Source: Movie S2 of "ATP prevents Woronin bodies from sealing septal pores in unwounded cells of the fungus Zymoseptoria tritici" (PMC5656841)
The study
The authors wound cells of this wheat pathogen and use live imaging and electron microscopy to study septa (the cross-walls between cells), the pores in them, and Woronin bodies, small organelles found near the pores.

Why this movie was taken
It is part of the basic description of laser wounding. A hypha of three cells separated by septa is hit with a 405 nm laser pulse (200 ms in the methods), marked "LASER" according to the caption. The cells express cytoplasmic eGFP, which reports where cytoplasm is; it does not mark Woronin bodies or membranes. No drug treatment is mentioned. The first and last usable frames are greyscale transmitted-light-like views labelled "Before laser rupture" and "After laser rupture"; the eGFP sequence presumably lies between them, but this was not checked. The caption says arrowheads mark septa in the first frame, the clock gives seconds and milliseconds, and the scale bar is 10 µm; none of these is visible in the two frames checked. Methods give 100–150 ms exposures.

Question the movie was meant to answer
What happens to the cytoplasm of the targeted cell and of the other cells after laser wounding?

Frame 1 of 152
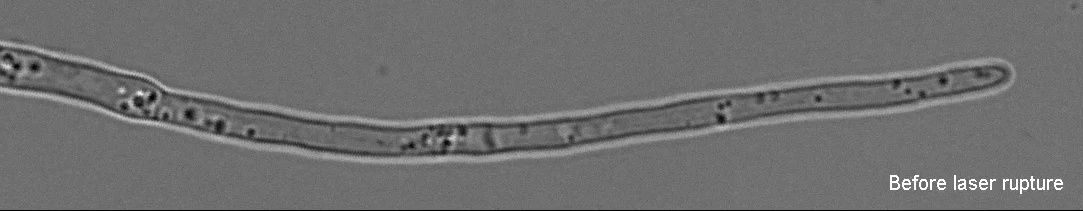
This hypha of the wheat pathogen *Z. tritici* is a row of cells sharing one tubular wall, divided by septa that each have a small central pore. In ascomycetes generally, open pores let cytoplasm pass between cells, so neighbours share resources but also risk: turgor presses the contents against the wall, and a breach in one cell could drain the others. Woronin bodies, dense peroxisome-derived organelles kept near the pores, are known in other species to plug them after injury. The laser pulse will test how far damage spreads: the cytoplasmic eGFP should show whether the wounded cell empties and whether its neighbours lose or keep their contents.

For now the hypha is intact, in this unlabelled transmitted-light view. Its side walls run unbroken to a rounded, closed tip, the tube is evenly filled, and no material lies outside it, all consistent with pressurised cells. Dark, refractile granules, probably lipid droplets or small vacuoles, cluster at a slight constriction toward the older end and again midway along the hypha. These sites, or the faint cross-band just tipward of the middle cluster, might mark septa, but I cannot confirm that here. Woronin bodies cannot be identified, and whether the pores are open cannot be judged without following the eGFP.

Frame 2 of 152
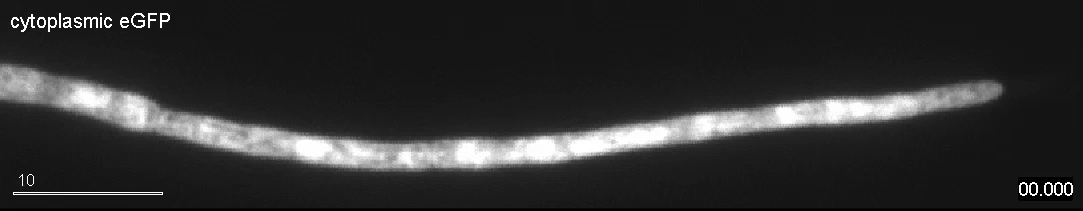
All the cells still hold their cytoplasm just before wounding: eGFP fills the hypha from its older end to the tip, with no plume in the medium, which supports the earlier reading of intact, pressurised cells. The switch from transmitted light to fluorescence is not a cell response; this is the baseline at time zero.

Within the tube, eGFP is patchy. Dimmer pockets probably mark vacuoles, lipid droplets or other organelles that exclude the protein. Brighter patches may be cytoplasm-rich stretches between them, and some could be nuclei, since free eGFP is small enough to enter through nuclear pores. The dimmer tip is narrower, so at least part of its lower signal may simply reflect less cytoplasm in depth.

No gap clearly locates a septum. Similar signal along the hypha does not show that the pores are open either, because each cell can make its own eGFP; uneven loss after the pulse would be more informative.

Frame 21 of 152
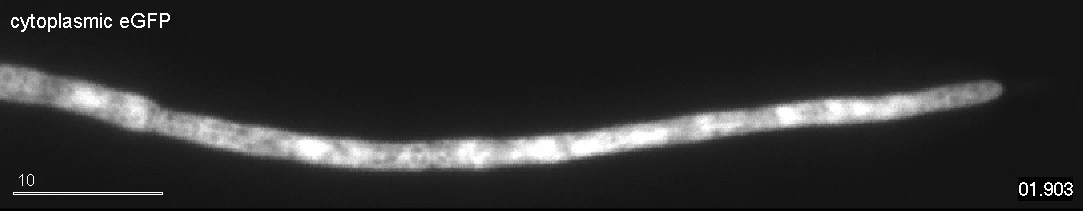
The cells are still unwounded and holding their contents: over 1.9 s, eGFP stays about equally strong along the whole hypha, the outline keeps its width, and nothing leaks into the medium. Bleaching is also slight so far, so an abrupt loss later would point to cytoplasm leaving or to the pulse itself.

The large bright and dim patches stay nearly in place, so there is no bulk flow along the tube. Free eGFP typically diffuses a micrometre or two within a fraction of a second in cytoplasm, so lasting patches are unlikely to be simple concentration differences. They more likely reflect nuclei or organelle-poor stretches beside organelles that exclude eGFP, which supports the earlier reading. Small dim pockets and bright patches shift slightly, probably from organelles jostling or moving locally. The septa and the state of their pores remain unresolved.

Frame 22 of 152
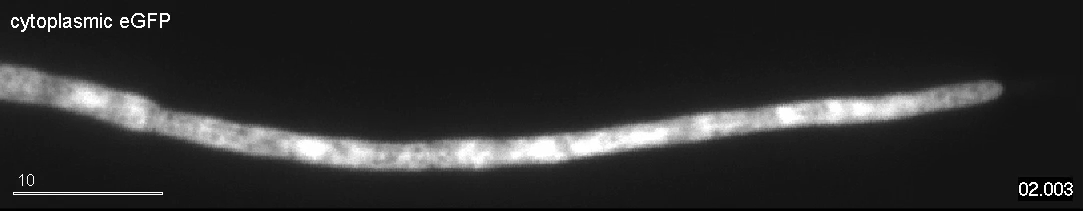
The hypha did not visibly change over this 0.1 s: every stretch from the older end to the tip still holds its eGFP, the tip stays rounded and in place, and nothing spills into the medium, so there is no sign yet of a breach. Tip growth, which in fungal hyphae generally runs at micrometres per minute or less, would be far too slow to show over such a step, so the still tip does not tell us whether the hypha is growing.

The step does show how finely the movie samples time. Pressure-driven outflow through a wound can begin within a fraction of a second, so images 0.1 s apart should catch its onset and show which region loses cytoplasm first. The small differences in eGFP texture near the tip are no larger than frame-to-frame noise.

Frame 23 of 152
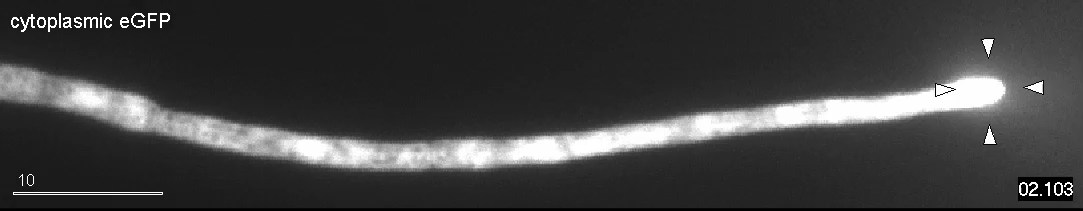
The laser pulse is now striking the apical cell: four arrowheads converge on the hyphal tip, and eGFP signal there jumps to saturation within 0.1 s. The cell cannot have made or gathered that much eGFP so quickly; the 405 nm light is probably exciting eGFP directly, with scattered light and some autofluorescence adding the glow in the surrounding medium. The brightening fades gradually toward the older end, so it does not mark a septum or show cytoplasm moving.

Underneath, the focused light is probably being absorbed by wall and cytoplasmic molecules, and the local heating and photochemical damage could breach the membrane and wall. Turgor would then push cytoplasm out. No breach is visible yet: the tip keeps its rounded outline and has no distinct plume, though the glare could hide a small leak. Farther back, the hypha keeps its width and eGFP pattern, so the older cells show no loss so far.

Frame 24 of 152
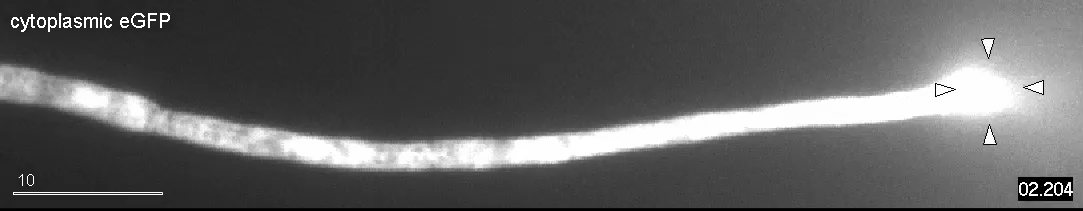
The apical cell has probably just been breached and begun to spill cytoplasm, although the pulse is still flooding it with light. Its crisp, rounded tip has given way within 0.1 s to a wider, ragged-edged cloud of eGFP signal that reaches past the former side walls and slightly beyond the apex. Turgor could drive such an escape as soon as the wall and membrane fail. A 200 ms pulse would span about two images, so stronger glare could also blur the outline; a cloud that persists or drifts once the light goes off would confirm leakage.

The hypha behind the tip shows no drainage: its width is unchanged and the older stretches keep their patchy eGFP. Saturation now extends farther back, but direct excitation and scatter by the pulse explain this better than backward flow of cytoplasm. The glare would hide early loss from the apical cell, and it still gives no reading on the septal pores.

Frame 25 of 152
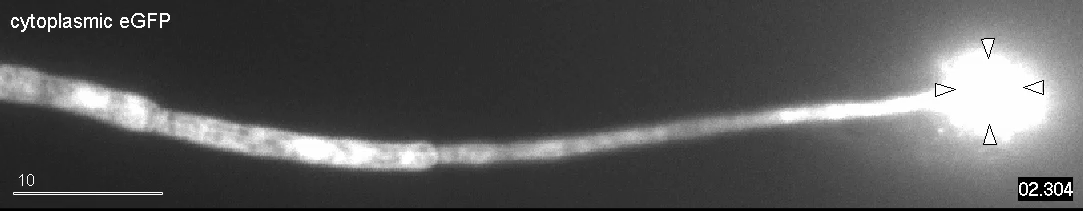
The apical cell has burst and is rapidly losing its cytoplasm, while the cell behind it still holds its own. Within 0.1 s its tube dims and narrows by about a quarter along its whole length, confirming the suspected breach. Turgor had probably been stretching the wall elastically; as pressure drops, the wall recoils and helps squeeze out the contents. Lost glare exaggerates the dimming, but it cannot explain a width step this sharp. The saturated cloud at the wound, now about 8 µm across, probably mixes escaping eGFP with laser light, so its size does not measure how much cytoplasm is out.

The width step, midway along the hypha near the earlier granule cluster, most likely reveals the first septum. The middle cell stays wide, filled and patchy up to a rounded end, suggesting that it retains pressure and its septum withstands the sudden difference. A Woronin body may have plugged the pore, but a narrow open pore could also limit loss over so short a time. The oldest cell shows no clear loss.

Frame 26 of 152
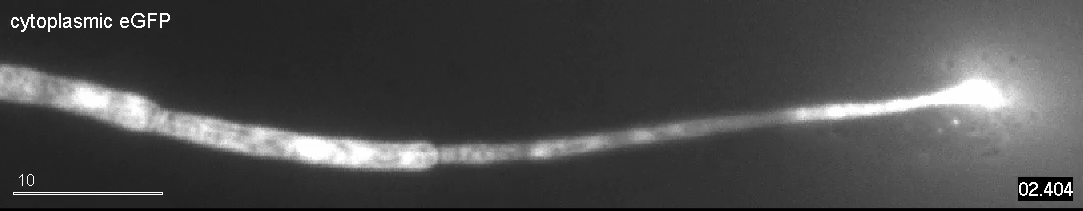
The ruptured apical cell has lost most of its pressure: its tube narrows by only another 6% or so near the septum, after about a quarter in the previous 0.1 s, so most of its elastic recoil came in the first fraction of a second. It still holds patchy eGFP, so it is not empty.

The large cloud collapses within 0.1 s to a compact, bright wedge at the wound mouth, inside a diffuse haze. Rapid dilution probably contributes, since free eGFP can diffuse several micrometres through water in this time. The laser light has weakened but not gone, because the medium is still about twice as bright as before the pulse, so the wedge's brightness says little about how much cytoplasm sits there. Small dark spots now stand out against the haze on both sides of the wound, with a few bright specks. The dark ones are probably granules that exclude eGFP, so the burst had thrown organelles several micrometres out within 0.3 s of the pulse's start.

Behind the first septum, the middle cell keeps its width, signal and rounded end. The septum still supports the pressure difference, but whether its pore is plugged or just leaking slowly remains open.

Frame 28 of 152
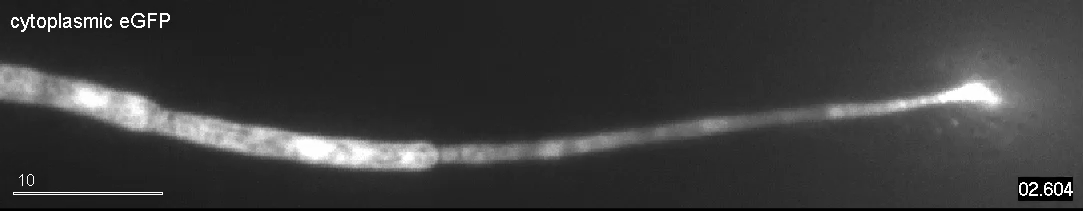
The apical cell is still draining through its wound: over 0.2 s, eGFP patches in the middle of its tube shift toward the tip at roughly 10 µm/s, far faster than typical organelle transport, so bulk flow is probably carrying the contents out. The tube no longer narrows measurably, so the wall's recoil is largely spent and something else must now supply volume. Water drawn osmotically across membrane that is still intact along the tube, or swelling vacuoles, could do this, but that is a guess.

The flow is uneven: patches next to the first septum barely move, and those farther out travel faster. A tube closed at one end and gaining or squeezing out fluid along its length would flow this way, so most of the escaping fluid probably does not come through the septum. The septal pore therefore cannot be passing much cytoplasm, although a slow leak remains possible.

Outside, the haze fades as eGFP disperses and the laser light weakens. The medium is still brighter than before the pulse, so the wedge that persists at the wound may be ordinary cytoplasm lit strongly rather than dense material. The middle cell keeps its width, signal and rounded end, and the oldest cell is also unchanged.

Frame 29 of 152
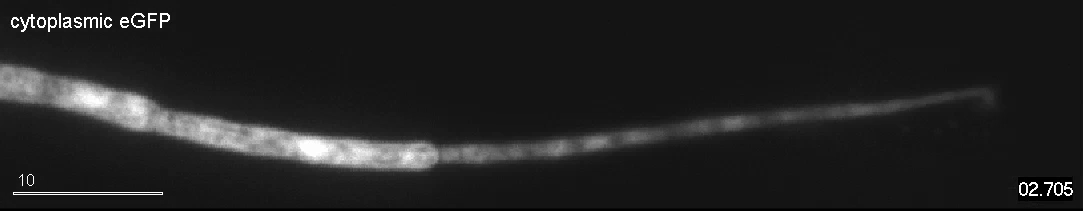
The apical cell is probably still draining, but now without the laser's glare. Within 0.1 s the bright wedge, the haze and the raised background vanish together, too abruptly for dense material to disperse, so the 405 nm light had most likely been lighting eGFP at the wound until now.

What remains at the wound is a thin, dim tube ending in a faint hook, probably the collapsed tip or a little extruded cytoplasm. The released eGFP is apparently too dilute to see. Patches midway along the apical tube seem to sit another micrometre or so tipward, while those beside the first septum move less. The tube's width is the same as 0.1 s before, so this flow is probably no longer powered mainly by wall recoil; water entering along the tube would fit.

The middle and oldest cells keep their width and patchy eGFP. The first septum is still holding, though whether its pore is plugged remains unresolved.

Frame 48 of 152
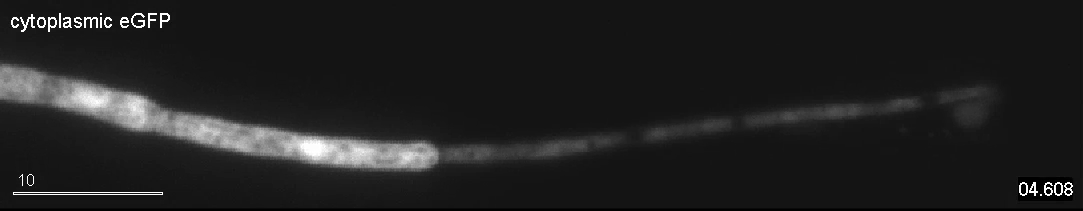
The apical cell is still emptying about two seconds after the pulse, in uneven spurts. Dark gaps in its eGFP column, probably vacuoles or other organelles spanning the collapsed tube, travel tipward. One about 10 µm from the first septum advances at roughly 2 µm/s, while gaps nearer the wound move several times faster. This gradient means that fluid is gained along the tube rather than streaming in through the septum. The tube narrows by only about 3 to 7%, too little to supply that flow, so water is probably entering by osmosis across membrane that survives along the tube. Such dilution, together with diffusion, would also explain why the barely moving stretch beside the septum loses about two fifths of its eGFP.

The terminal signal fades and returns, and between about 3.7 and 4.0 s a rounded clump of cytoplasm wells out beside the wound during a spurt. It dims slightly but persists for at least 0.6 s, whereas free eGFP should disperse sooner, so the extruded cytoplasm is probably gelled or membrane-bound.

The middle and oldest cells lose only about 5%, which argues against bleaching. The middle cell's steady width makes a substantial leak increasingly unlikely and favours a plugged pore, though no Woronin body is visible.

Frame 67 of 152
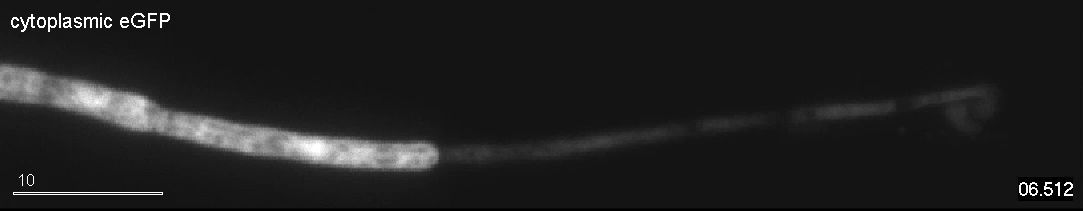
The apical cell is still emptying between about 2 and 4 seconds after the pulse, in surges. Two dark gaps in its eGFP column, probably vacuoles or other organelles, each travel about 10 µm tipward. Both start slowly, and the leading one peaks near 10 µm/s around 5.7 s before slowing to about 3 µm/s. The surge follows the arrival of an earlier gap at the wound, so large organelles squeezing through the exit, or gelling cytoplasm there, could briefly obstruct flow. A thinner gap trailing the pair stops at about 17 µm from the first septum near 6 s, so the inner column is already stalling while the outer one moves on. The extruded clump meanwhile opens into a curl.

The two gaps' similar average speeds show the outer column moving largely as a unit. The tube narrows by only about 5% or less meanwhile, far too little for that much displacement, so water probably enters. A strong leak from the middle cell should bring in bright eGFP, yet the apical stretch beside the septum loses over two fifths of its signal. The middle and oldest cells remain wide and filled, still favouring a plugged pore.

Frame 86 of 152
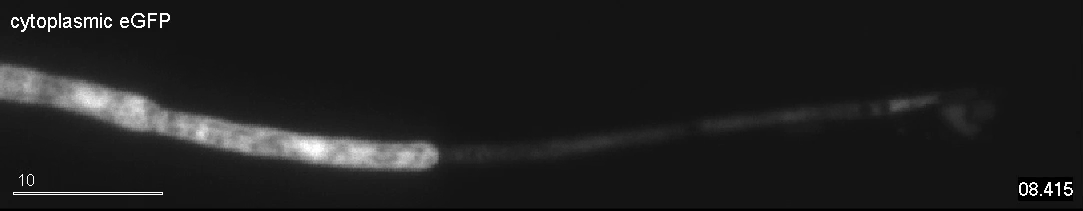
The apical cell's outflow is now confined mainly to its distal part, about 4 to 6 seconds after the pulse. A dark gap roughly 17 µm from the first septum stays put, probably marking a vacuole or other organelle, while a bright cytoplasmic stretch nearer the wound slides tipward at about 1.5 to 4 µm/s and slows late. The outer column therefore no longer moves as a unit.

That stretch shortens from nearly 6 to about 3.5 µm and brightens by about half as its rear catches up with its front, suggesting cytoplasm compacting behind a narrowed or partly clogged exit. The dim column behind it lengthens without any measurable narrowing of the tube, so water is probably entering there, or fluid is slipping past the stalled organelle. The strand beyond it loses most of its eGFP, while the extruded clump keeps its brightness.

The stalled gap argues against steady flow through the septal pore, unless an organelle is stuck and fluid passes around it. The middle and oldest cells stay wide and filled, still favouring a plugged pore.

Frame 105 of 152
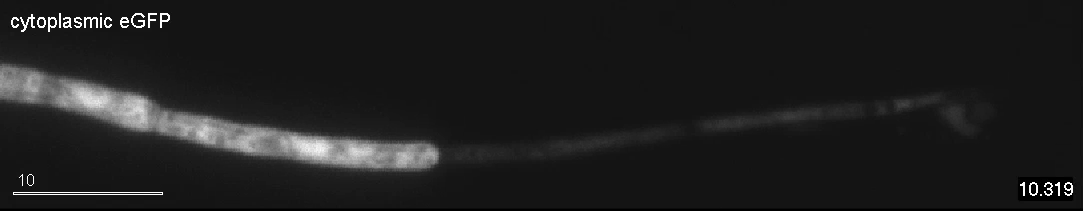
The apical cell has nearly stopped flowing about 6 to 8 seconds after the pulse, so the pressure that drove its contents out is probably almost spent. The stalled gap stays put, and the gaps near the wound, which had been sweeping tipward, now move little. The compacted stretch at the exit dims roughly in place, probably because eGFP is seeping or diffusing out of disrupted cytoplasm. Bleaching alone would not explain this, since the middle cell dims far less. The residue in the tube and the fading but persistent clump outside suggest that gelled or membrane-bound material remains after the soluble protein leaves.

The middle cell keeps its width and rounded end, although its bright patch broadens and dim pockets beside it shift slightly. This looks like local organelle rearrangement, with no net drift toward the septum. Several seconds without drainage further favour a plugged pore, though eGFP cannot show what seals it. The oldest cell also remains filled.

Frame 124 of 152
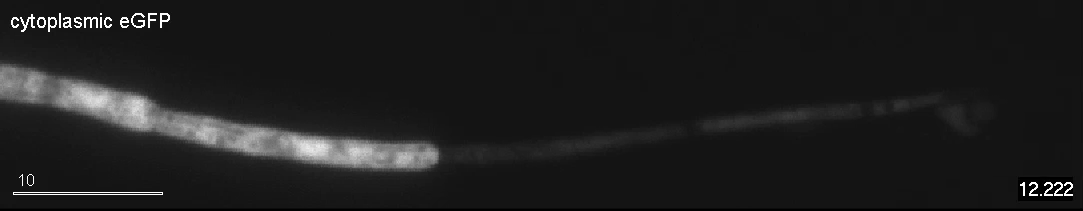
The wounded apical cell has stopped moving its contents, about 8 to 10 seconds after the pulse, but is still losing soluble protein. The gaps in its residue and the clump outside hold their positions, yet the stretch at the exit and the clump each lose about a quarter of their eGFP, while the middle cell loses only about 3%. Bleaching cannot explain that difference, so eGFP is probably diffusing slowly out of gelled or membrane-bound material. The tube's width is steady, and the cell shows no refilling or repair.

The stretch just tipward of the first septum adds evidence for a seal. It stays dim beside a cell full of eGFP, although an open pore should let the protein through by diffusion and pressure-driven flow, unless it were quickly washed away. The middle cell keeps its width, and its dim pockets and bright patches only jostle in place, without drifting toward the septum.

The oldest cell stays filled too, but its retention tells us little about the second septum, which probably lies at the abrupt width step behind the middle cell. With the middle cell still pressurised, that septum's pore has probably not been tested.

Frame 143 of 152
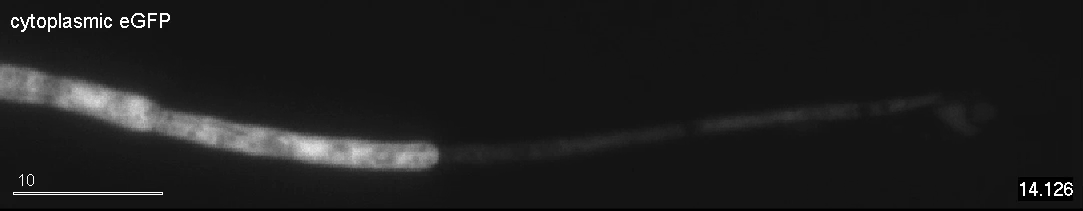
The wounded hypha has settled about 10 to 12 seconds after the pulse, with a spent apical cell beside two filled ones. Over 1.9 s, the gaps in the apical residue and the clump at the wound hold their positions to within about 0.3 µm, so no tipward flow remains. The inner residue dims no faster than the intact cells, but the distal residue still loses about 14% of its eGFP against 4% in the middle cell, so a little protein is probably still diffusing out near the wound.

The middle cell keeps its width, rounded end and most of its eGFP. Steady width is the stronger sign of a seal. In this species the pore is about 41 nm wide (PMC5745230); pressure-driven flow through one that is open would still probably deflate so small a cell within seconds, whereas diffusion through it might take many minutes to dim the cell. The apical stretch beside the first septum also gains no eGFP, which argues against a substantial leak, although a very slow one would be hard to see.

At the width step behind the middle cell, the oldest cell shows only slight texture changes, so the presumed second septum remains untested.

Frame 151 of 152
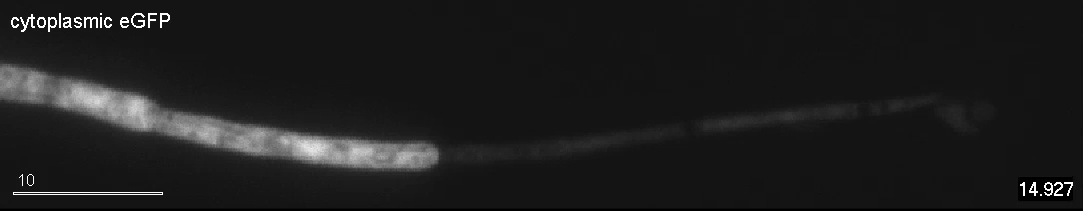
The hypha holds the same state for another 0.8 s: the apical cell is spent, while the middle and oldest cells remain filled nearly 13 s after the pulse. The gaps in the apical residue and the clump at the wound do not move, so no outflow, refilling or repair is detectable.

The middle cell still ends in a rounded dome facing the emptied cell. That shape would fit its turgor bowing the septum outward, now that nothing pushes back. eGFP does not mark the septum here, but in the same study's Movie S3, septa labelled at the plasma membrane are flat before rupture and bow toward the injured cell afterwards. The middle cell's width is unchanged to within about 2%, which continues to favour a sealed pore. Since the light went off it has dimmed by about 22% against 18% for the oldest cell, a small gap that could be uneven bleaching or, less likely, a trace of leakage.

What the movie leaves open is when the seal formed. The middle cell showed no clear loss even in the first images after the breach, so a plug, perhaps a Woronin body, could have been swept into the pore almost at once, or the pore could already have been closed before wounding. Exchange between the intact cells was not tested.

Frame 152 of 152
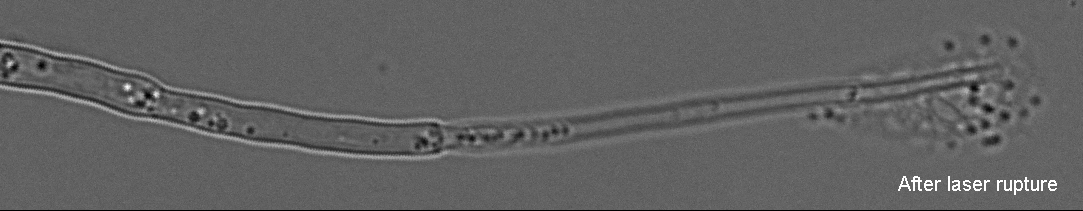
The wounded apical cell remains a deflated tube, while the two older cells still look wide and filled, so the transmitted-light view agrees with the eGFP result. Its side walls can still be traced along most of its length, about 30% closer together than before wounding, fitting a breach at the tip followed by elastic shrinkage rather than shattering of the whole wall.

Dark granules, probably lipid droplets or other organelles, and wispy, possibly membranous debris lie scattered around the wound over about 15 µm. The cell therefore lost organelles as well as soluble protein, and more material than the eGFP clump revealed. At least three of the granules lie where dark spots already stood out in the glare at 2.4 s, so they left in the initial burst and then stayed put.

A row of roughly eight or nine granules fills the apical cell's first 8 µm beside the septum, where flow was slowest. Far fewer were obvious there before wounding, so some may have been drawn out from the cluster at the septum or brought into focus as the tube collapsed. Because granules exclude eGFP, they could partly explain that stretch's dimness, which makes the middle cell's steady width the stronger evidence for a seal. Granules also lie just inside its rounded end, but none can be identified as a Woronin body.

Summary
A *Z. tritici* hypha is a chain of turgid cells separated by septa, whose pores can join the cells but could also spread damage. From 0 to 2.0 s all the cells held eGFP, with no bulk flow. At 2.1 s the laser struck the apical cell's tip, and by about 2.3 s that cell had burst and its tube had narrowed by about a quarter, exposing the first septum as a sharp width step. By 2.4 s granules had been thrown out of the wound. Turgor and elastic wall recoil probably drove this first burst. Outflow then continued at up to roughly 10 µm/s, in surges and with almost no further narrowing, so water was probably entering along the tube. Flow became confined to the distal part between about 6 and 8 s and had nearly stopped by 10 s, leaving residue in the tube and a clump outside, both of which slowly lost eGFP.

The middle cell kept its width, a rounded end and most of its eGFP to about 15 s, and the oldest cell also stayed filled. The first septum therefore held against a sudden pressure difference, probably because its pore was plugged or already closed.

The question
The movie answers clearly for this one hypha over about 13 s. The targeted apical cell loses most of its cytoplasm, fastest in the first second (frames 24–29) and almost completely by frames 105–124. The adjacent middle cell keeps its contents (frames 25–151), with its width steady to about 2%, and so does the oldest cell. The middle cell dims by about 22% and the oldest by about 18% after the laser light goes off, so most of this is probably bleaching. The final transmitted-light view (frame 152) agrees, showing a deflated apical tube, expelled granules and two filled cells.

What protects the middle cell is not answered here. In this species Woronin bodies of about 129 nm are known to plug pores of about 41 nm after wounding, usually from the intact side (PMC5745230), and an open pore that size would probably have let the cell deflate within seconds. But no Woronin body is identifiable in this movie, and a plug formed within a fraction of a second looks the same as a pore closed beforehand. The second septum was probably never challenged. Long-term survival is unknown.

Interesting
1. The emptied apical tube narrows by about a third but shortens little (frames 1 and 152), and most of the narrowing is over within 0.3 s. Its wall may have been stretched mainly around its circumference, as expected in a pressurised cylinder. I am fairly sure of the narrowing, less so of the length. Labelling the wall and deflating cells osmotically would test it.

2. Outflow goes on for seconds after the tube stops narrowing, faster toward the wound, while the stretch beside the septum dims almost without moving (frames 26–67). Water entering by osmosis across surviving membrane would explain this. It also comes in surges, and near the exit cytoplasm compacts while gaps farther back stall (frames 48–105), so organelles or gelling cytoplasm may partly clog the wound. I am fairly sure of the flow pattern, but both causes are guesses. Changing the medium's osmolarity, and vacuole and nuclear markers with faster imaging, would test them.

3. Granules form a row beside the septum in the emptied cell, though many others lie outside (frame 152), and fewer were obvious there before wounding (frame 1). They may have been drawn out from the cluster at the septum, have sat where flow was weakest, or have been tethered there. The row is clear, but its origin is unknown. Lipid, peroxisome and Woronin-body markers, followed through wounding, would separate these possibilities.

